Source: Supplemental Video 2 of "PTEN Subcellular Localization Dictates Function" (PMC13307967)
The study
PTEN is a phosphatase that opposes PI3K signalling and limits neuronal growth. The authors use retroviruses in mouse hippocampal dentate gyrus to delete endogenous Pten and express tagged or targeted PTEN, then examine its location and neuronal shape.

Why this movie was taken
It is the second live example of tagged PTEN in developing granule neurons. Pten flx/flx x Ai14 mice were injected at postnatal day 7 with retrovirus encoding PTEN-Halo9-T2A-Cre; acute slices were imaged by two-photon microscopy 8 days later. Cyan: PTEN-Halo9, labelled with a far-red HaloTag dye (JF669). Red: tdTomato, the Cre reporter filling the cytoplasm of infected cells. Expression of the two varies between cells, so some may look more red or more cyan. Maximum projections of 25 planes (0.5 µm step), every 2 min; the printed clock runs 0 to 58 min. Scale bar 5 µm. The same sequence is shown three times: balanced contrast, then contrast optimised for cyan, then for red, so brightness cannot be compared between passes.

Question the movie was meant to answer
Where is PTEN in these neurons relative to tdTomato, and does its distribution change over the hour?

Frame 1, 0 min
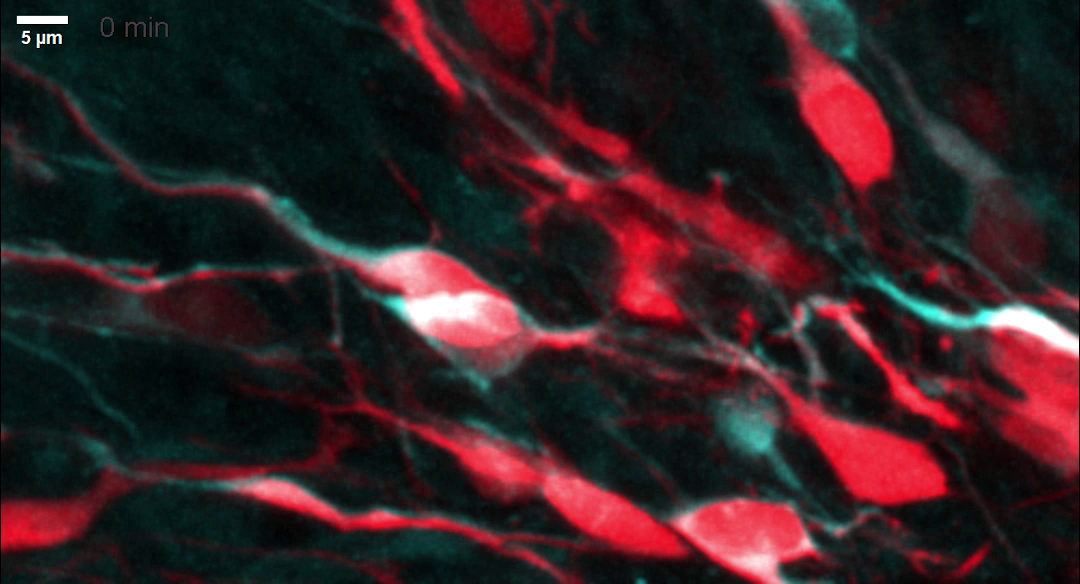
These are granule neurons about 8 days old, born from progenitors that were dividing when the virus was injected; a retrovirus of this kind can label only cells that divide, because its genome cannot pass an intact nuclear envelope (PMC5335612), so dividing glial progenitors may be labelled too. At this age granule neurons normally extend dendrites toward the molecular layer and an axon toward the hilus. PI3K makes PIP3 at the plasma membrane, driving growth through Akt and mTOR; PTEN dephosphorylates PIP3, so where PTEN sits could determine where growth is restrained. In infected cells Cre removes endogenous Pten and switches on tdTomato, while PTEN-Halo9 supplies the replacement. The movie asks whether PTEN merely fills the cytoplasm like tdTomato or concentrates somewhere, and whether that changes within an hour.

The neurons are already polarised, with tapered somata and long, thin processes. PTEN extends well beyond the soma: one neuron's process is rich in PTEN with little visible tdTomato, and a process leaving the central pair of somata carries both. Several somata full of tdTomato show little PTEN, while a few pale cells show mostly PTEN. Tagged PTEN probably varies with viral expression, whereas tdTomato comes from a permanently recombined locus. Because this projection superimposes neighbouring cells, PTEN beside or over a tdTomato-filled soma may belong to another cell. One frame cannot show movement.

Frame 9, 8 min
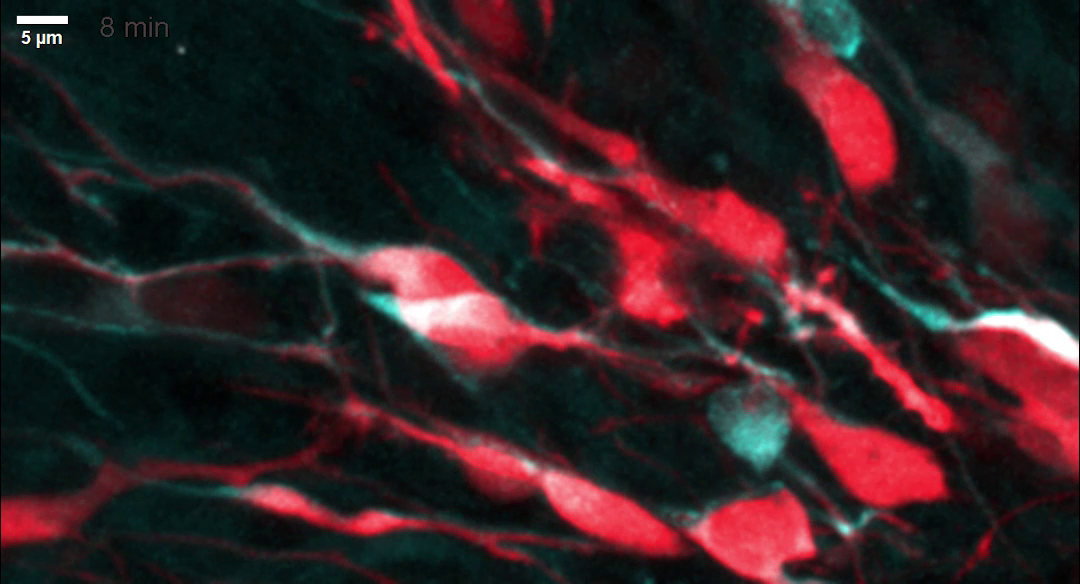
The most active structure is a stout, tdTomato-filled process among the somata. Over 8 minutes it goes from hooked to straighter and fuller, and by the end its upper end bears several short knobs and fine projections. Changes this fast suggest actin-driven remodelling, as in a growth cone or immature dendrite, though its parent cell is unclear and a retrovirus can also label dividing glia. Its upper part carries PTEN as well as tdTomato, so PTEN is probably present where the process is remodelling, unless another neurite overlaps it.

Elsewhere PTEN's pattern holds: it stays strong in the process rich in PTEN and in the band across the central pair. The round soma with almost no tdTomato looks larger and fuller of PTEN, but neighbouring tdTomato-filled somata also change outline, so tissue drift through the imaged depth is likelier than new synthesis or PTEN redistribution. The same drift may exaggerate the process's apparent thickening.

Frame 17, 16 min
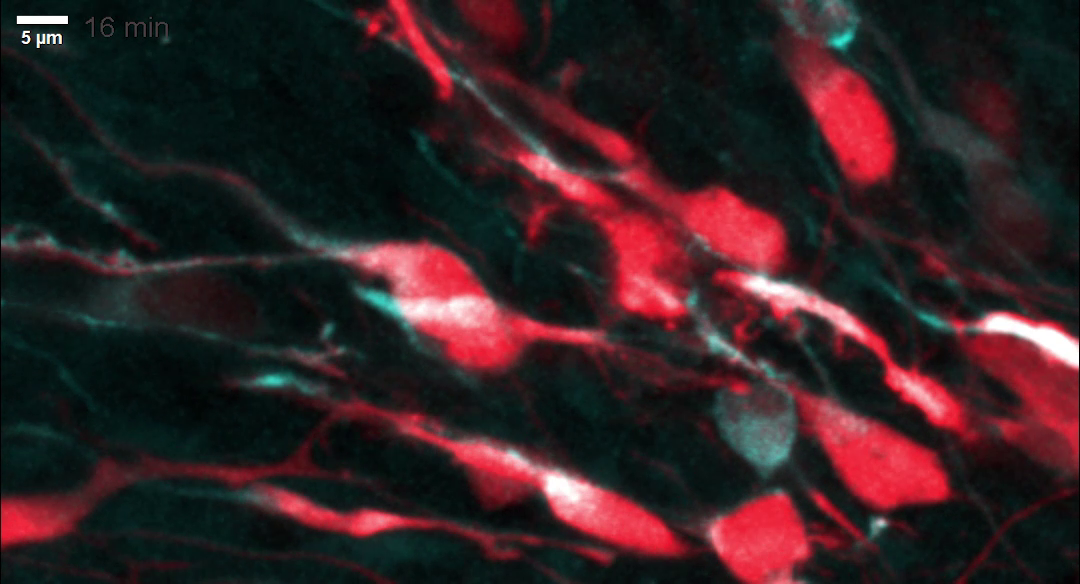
The stout process keeps remodelling at its leading end. Its knobs and fine projections first splay into a star-like tip (10 min) and merge into a broader, frilled end (12 min). They then gather into a compact mass (14 min), and by 16 min a smoother, tapered tip reaches about 4 µm farther along the neighbouring soma. That sequence fits actin-driven protrusion, retraction and consolidation, as in a growth cone, although a migrating immature cell or glial progenitor could look similar. A small tdTomato-filled rod already lay where the tip arrives, so part of this sudden gain may be a merger with it.

PTEN overlaps tdTomato more strongly in the upper part as it compacts and extends, so PTEN is probably carried into the remodelling region rather than excluded. Thickening would raise both signals, and an overlapping neurite could add PTEN, so this does not establish selective recruitment.

Between the central pair's two long processes, a forked neurite carrying both markers also explores: it drops a thin branch toward the lower process (10–14 min), loses it, and by 16 min has its tip about 5 µm farther along.

The round PTEN-rich soma now dims while PTEN at one pole of the lower bright soma brightens. Opposite changes in different cells fit drift through depth.

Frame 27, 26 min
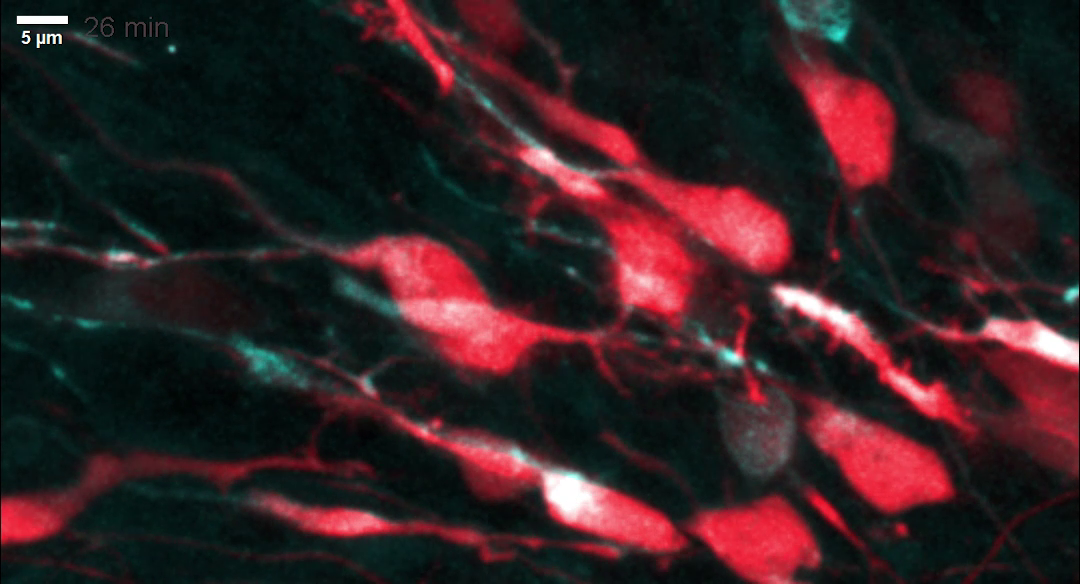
The stout process now gives back the ground it gained. Its tapered tip draws back about 6 µm in all, more than half of it abruptly by 18 min and the rest slowly, ending blunt while short knobs and spikes roughen its shaft. Withdrawal with side protrusions fits continued actin remodelling, with extension and retraction alternating, though the first jump could include separation from a small neurite that lay at the tip, or tilting out of the imaged depth. PTEN stays with the upper part as it withdraws, while the lower part remains mostly tdTomato. This makes a chance overlap with another neurite less likely and suggests that PTEN is unevenly distributed along the process.

A fine tdTomato-filled branch appears nearby by 20 min and later crosses a PTEN-rich neurite; the brighter PTEN spot at the crossing need not mean contact. Another PTEN-rich swelling, left of the lower neurons, splays and then elongates, resembling a growth cone. The round soma loses PTEN signal while the lower bright soma gains it at the pole facing its process. Slow, opposite changes in neighbouring cells fit the tissue sliding through the imaged depth better than general PTEN loss; the pole may be that soma's own cytoplasm coming into view.

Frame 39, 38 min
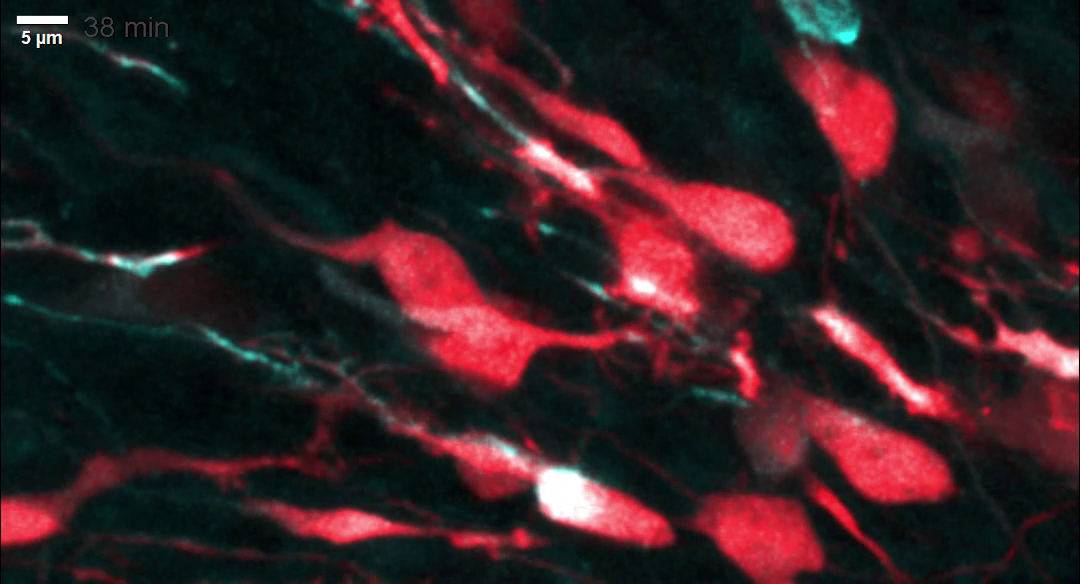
The long lower process that seemed to join the central pair now pulls away. It is continuous up to 34 min, breaks up by 36 min and ends by 38 min in a thick, bent tip roughly 12 µm short of the soma, with PTEN and tdTomato both gathered in it. A stub that thickens as the far segment vanishes fits real retraction, with cytoplasm drawn back, better than a focal shift alone. The forked neurite just above it also shortens, by about 10 µm, while thinning, so tilting out of depth may contribute there.

The stout process keeps shortening. Its upper end draws back another 4–5 µm, mostly by 34 min, passing through frilled, tapered and knobbed forms, while its lower end briefly fans out. By 38 min the shaft is smoother, as if actin-driven side protrusions have been resorbed. PTEN remains strongest in the upper segment but declines there by about a quarter, with a second, steadier pool in the lower swelling, so the shaft looks more evenly filled.

The fine tdTomato-filled branch becomes a short, kinked stub, and the PTEN-rich swelling thins into a slender neurite, suggesting further remodelling. The lower soma keeps a bright PTEN cap, perhaps its own polar cytoplasm or an overlapping cell.

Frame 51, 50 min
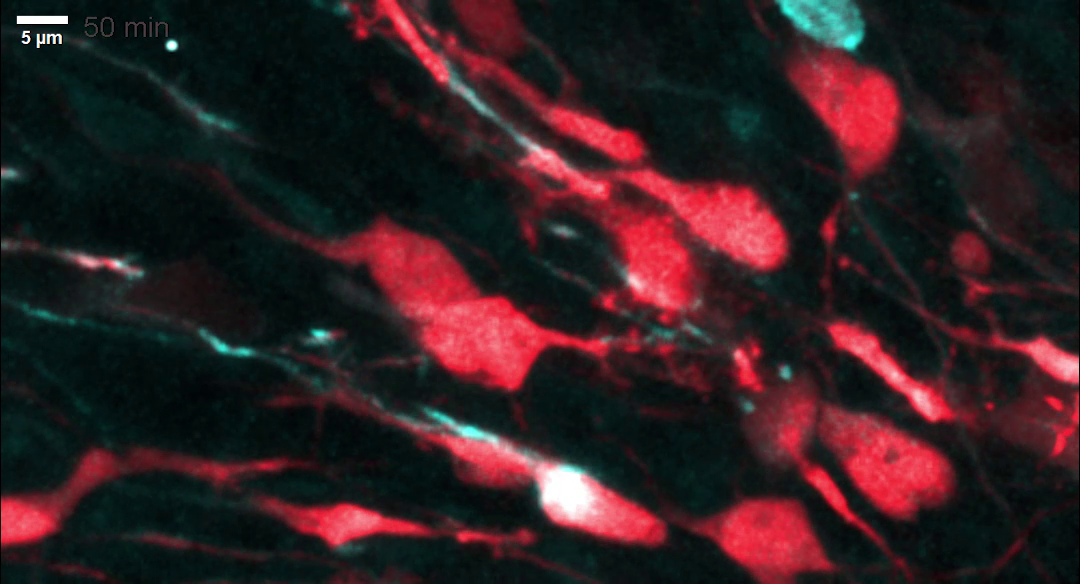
Two neurites near the central pair now move in opposite directions. The one left of the pair, with a PTEN-rich bend and a tdTomato-filled tip, draws back about 6 µm in small steps over the 12 minutes; PTEN and tdTomato gather in a short, compact end by 48 min, then the end thins and PTEN dims. Beside the pair's higher process, a thin neurite advances about 7 µm, mostly between 38 and 44 min, with a PTEN-rich segment several micrometres long at its moving end. PTEN is therefore present in both a withdrawing and an advancing tip, and its presence alone does not set the direction.

The stout process slows: its upper end gives up only about 2 µm, and its lower end swells until 46 min, then narrows. PTEN in its upper third falls to less than half of its 38-min level while tdTomato there barely changes, so thinning cannot explain the loss; PTEN redistribution or departure of an overlapping neurite could. The lower soma's PTEN cap stays bright, so general dye bleaching is unlikely. Beside that soma, a PTEN-rich strand now separates more clearly from the tdTomato-filled neighbour, supporting overlap between cells there.

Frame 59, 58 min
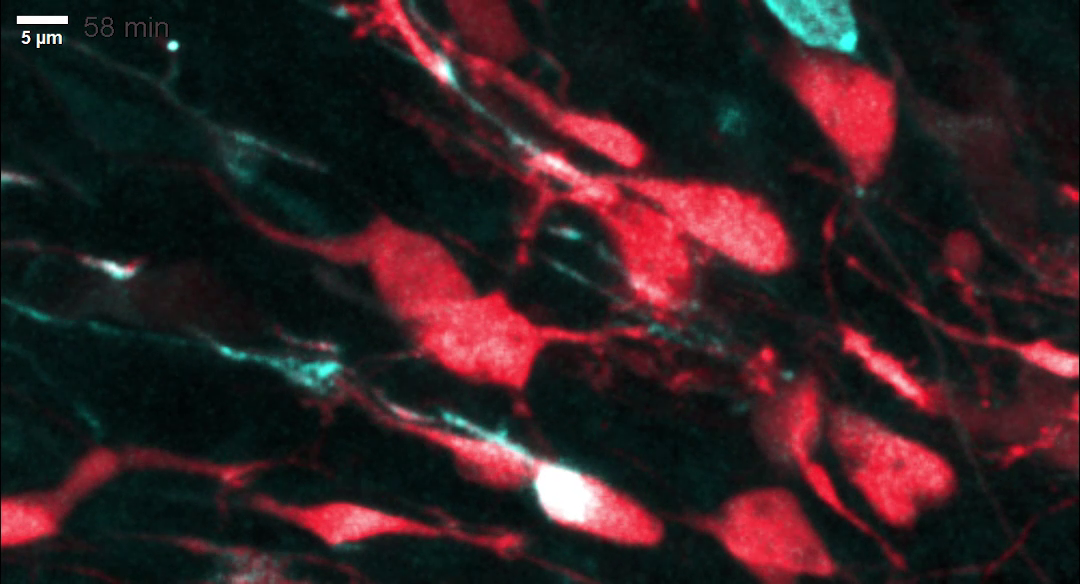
A PTEN-rich neurite running toward the lower bright soma now forms what looks like a growth cone. PTEN gathers in an end that splays short spikes by 54 min, about 10 µm beyond the neurite's PTEN-rich bend, then folds into a compact wedge. Faint PTEN strands already ran to this place at 50 min, and a PTEN-rich patch lay just above it, so swelling of an existing end, or merger of the two in projection, is likelier than a 10 µm advance in 4 minutes.

A genuine advance is clearer beside the central pair's higher process: the neurite there extends about 6 µm by 54 min as a thin thread, with PTEN in a bead along it, and its end then broadens into a fan, as a growth cone might.

The withdrawing neurite has stalled, and PTEN brightens again in its short end. Its earlier dimming was therefore probably a brief change in depth or thickness. The stout process shortens by about 3 µm and regrows knobs, with little PTEN.

Over the hour, PTEN reaches fine neurites and motile ends in proportions that differ from tdTomato. Its local pattern shifts within minutes as neurites remodel. Slow brightening of some somata and dimming of others fits drift through depth, so no cell-wide relocation is shown. Variable expression and overlapping cells still prevent a claim of selective targeting.

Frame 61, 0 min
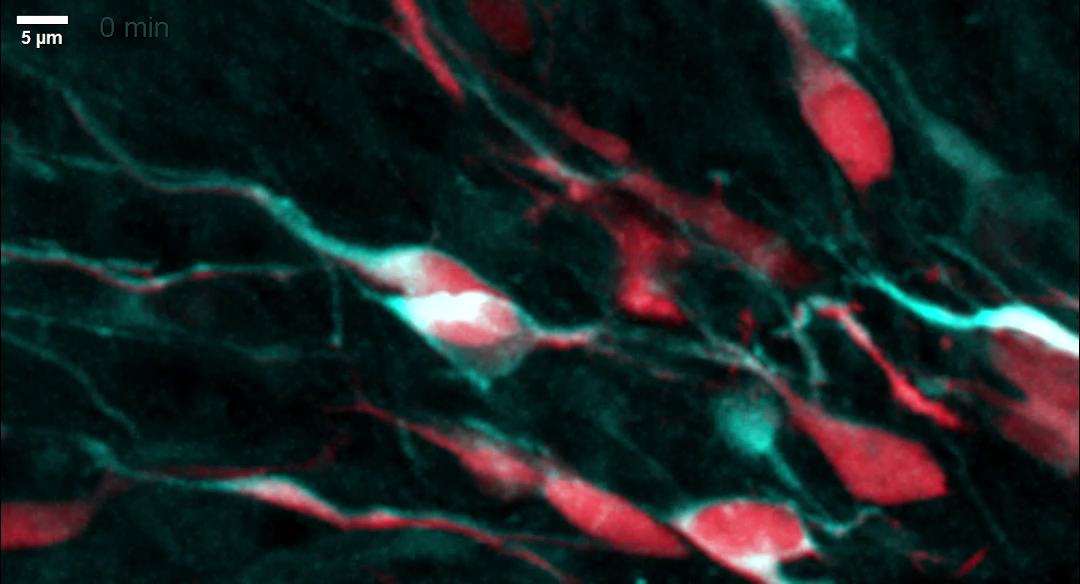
The neurons have not jumped to a new state: the clock has returned to 0 min and the same hour is starting again, now with contrast set for PTEN, so differences from 58 min are not a response.

At this setting PTEN can be followed through a dense set of fine neurites, many with little visible tdTomato. It lines the long process of the central pair and the thin processes of the spindle-shaped cell at lower left, supporting its presence well beyond the soma.

Within somata, PTEN looks less uniform than tdTomato. The lowest soma has PTEN around its margin and at one pole, with a tdTomato-dominated centre. Granule neurons have a large nucleus in a thin cytoplasmic shell, and tdTomato can enter nuclei, so this pattern probably reflects PTEN in the cytoplasm or near the membrane with less in the nucleus. The central pair's PTEN band could likewise be perinuclear cytoplasm, although an overlapping cell remains possible.

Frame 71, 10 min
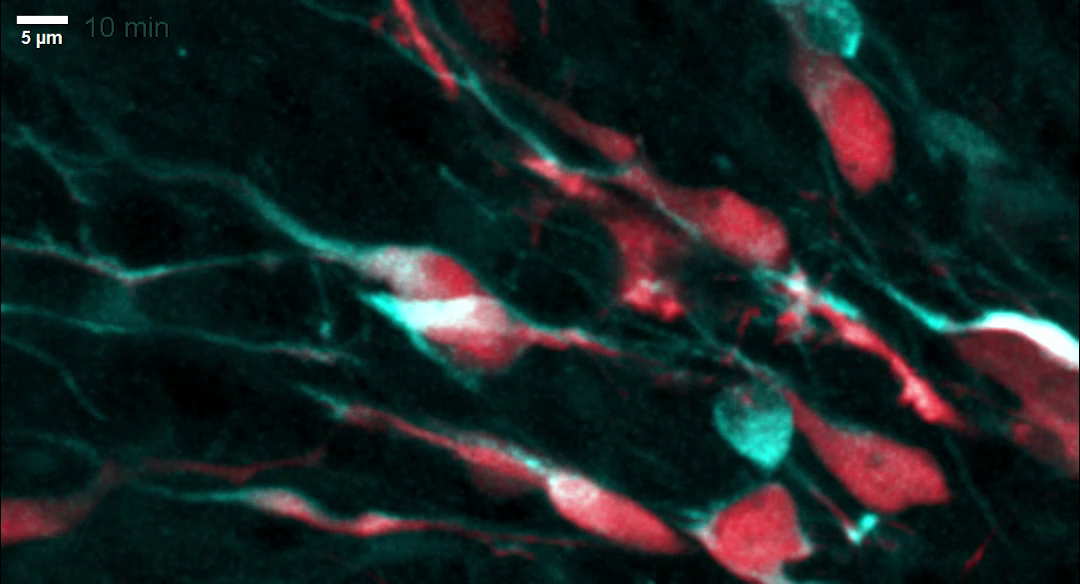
The stout process reshapes its leading end in this second look at the first 10 minutes, and the PTEN contrast shows PTEN in structures that tdTomato barely fills. At first a thin PTEN-containing strand, about 7 µm long, hangs from its hooked tip. By 6 min the strand has faded to a bead and a faint remnant, and by 10 min it is gone while the tip straightens and splays into a star with both markers. A growth cone resorbing one branch while extending others would look like this, although the strand may be another neurite leaving the imaged depth. PTEN was therefore already at this end before the star formed, which argues against recruitment in response to it.

The round soma comes further into view, its PTEN strongest toward the lower pole and weaker above, perhaps over the nucleus. The lowest soma loses its brightest PTEN patch at the lower edge, but a thin PTEN rim and polar cones still follow its outline as that outline changes, with a centre filled mainly by tdTomato. A rim that tracks the cell's own shape is hard to explain by an overlapping neighbour and fits PTEN in a thin cytoplasmic shell around a large nucleus. The companion movie of the same construct shows similar PTEN rings around tdTomato-filled nuclei. Membrane and cytoplasm still cannot be told apart in so thin a shell.

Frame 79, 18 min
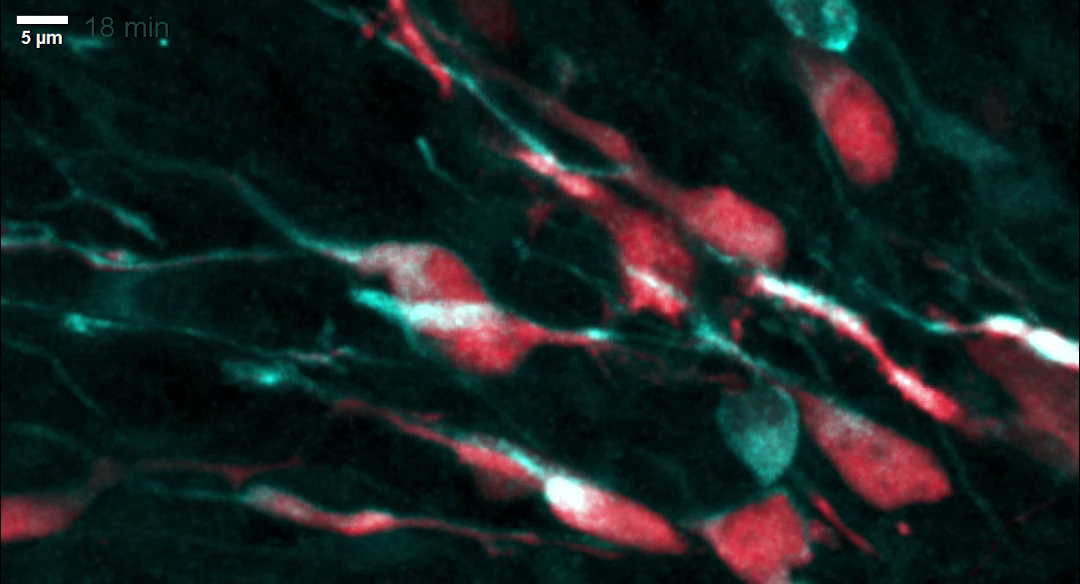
The stout process turns its star-like end into a compact mass, extends a tapered tip, then draws that tip back about 3–4 µm between 16 and 18 min. With PTEN contrast, the farthest 3 µm of the extended tip contain mainly tdTomato, while PTEN is concentrated just behind. So PTEN does not obviously lead this protrusion, which fits reports that PTEN sits mainly in the central part of growth cones with little in the actin-rich periphery (PMC3978343). However, a small PTEN-poor, tdTomato-filled rod lay in the same place before the tip arrived, so the PTEN-poor end may partly be that rod. At 10 min some PTEN lay beside the shaft rather than within its tdTomato outline, so an accompanying neurite could still contribute.

A PTEN-rich strand above the round soma brightens, and by 16–18 min an aligned streak crosses the nearby tdTomato-filled cell. A neurite advancing over that cell is plausible, so the streak need not be PTEN moving inside it. The lower bright soma's PTEN also sharpens into a compact cap between 14 and 18 min. This could be local accumulation, an overlapping neurite or cell, or the soma's own cytoplasm at its process pole sliding into the imaged depth as the round soma fades.

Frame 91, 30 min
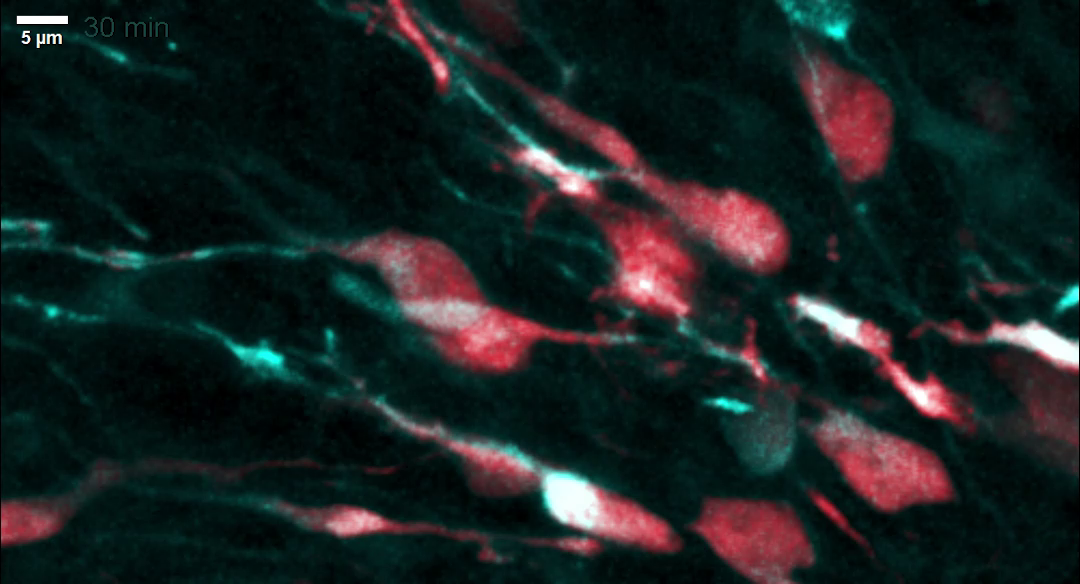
The stout process keeps withdrawing, its upper end drawing back about 4–5 µm, and PTEN goes with it. From 20–22 min PTEN reaches the blunt tip, and at 30 min it is concentrated in the thick upper 8–9 µm, while the knobbed shaft below remains richer in tdTomato apart from a smaller PTEN pool in the lower swelling. The earlier tdTomato-dominated tip was therefore probably too thin to show PTEN, a separate neurite, or filled by PTEN as the end thickened. Moving together makes an accompanying neurite less likely, though not excluded.

The PTEN-rich swelling left of the lower neurons splays by 22 min, elongates, then gathers into a wedge, as a growth cone might. Beside the round soma, a PTEN streak about 5 µm long with little tdTomato appears at 28 min and brightens without clearly changing length by 30 min. This could be a motile neurite tip, but that soma is dimming, so one drifting into the imaged depth is equally plausible. The lower soma's PTEN cap broadens; accumulation, overlap, and more of its own polar cytoplasm coming into depth remain indistinguishable.

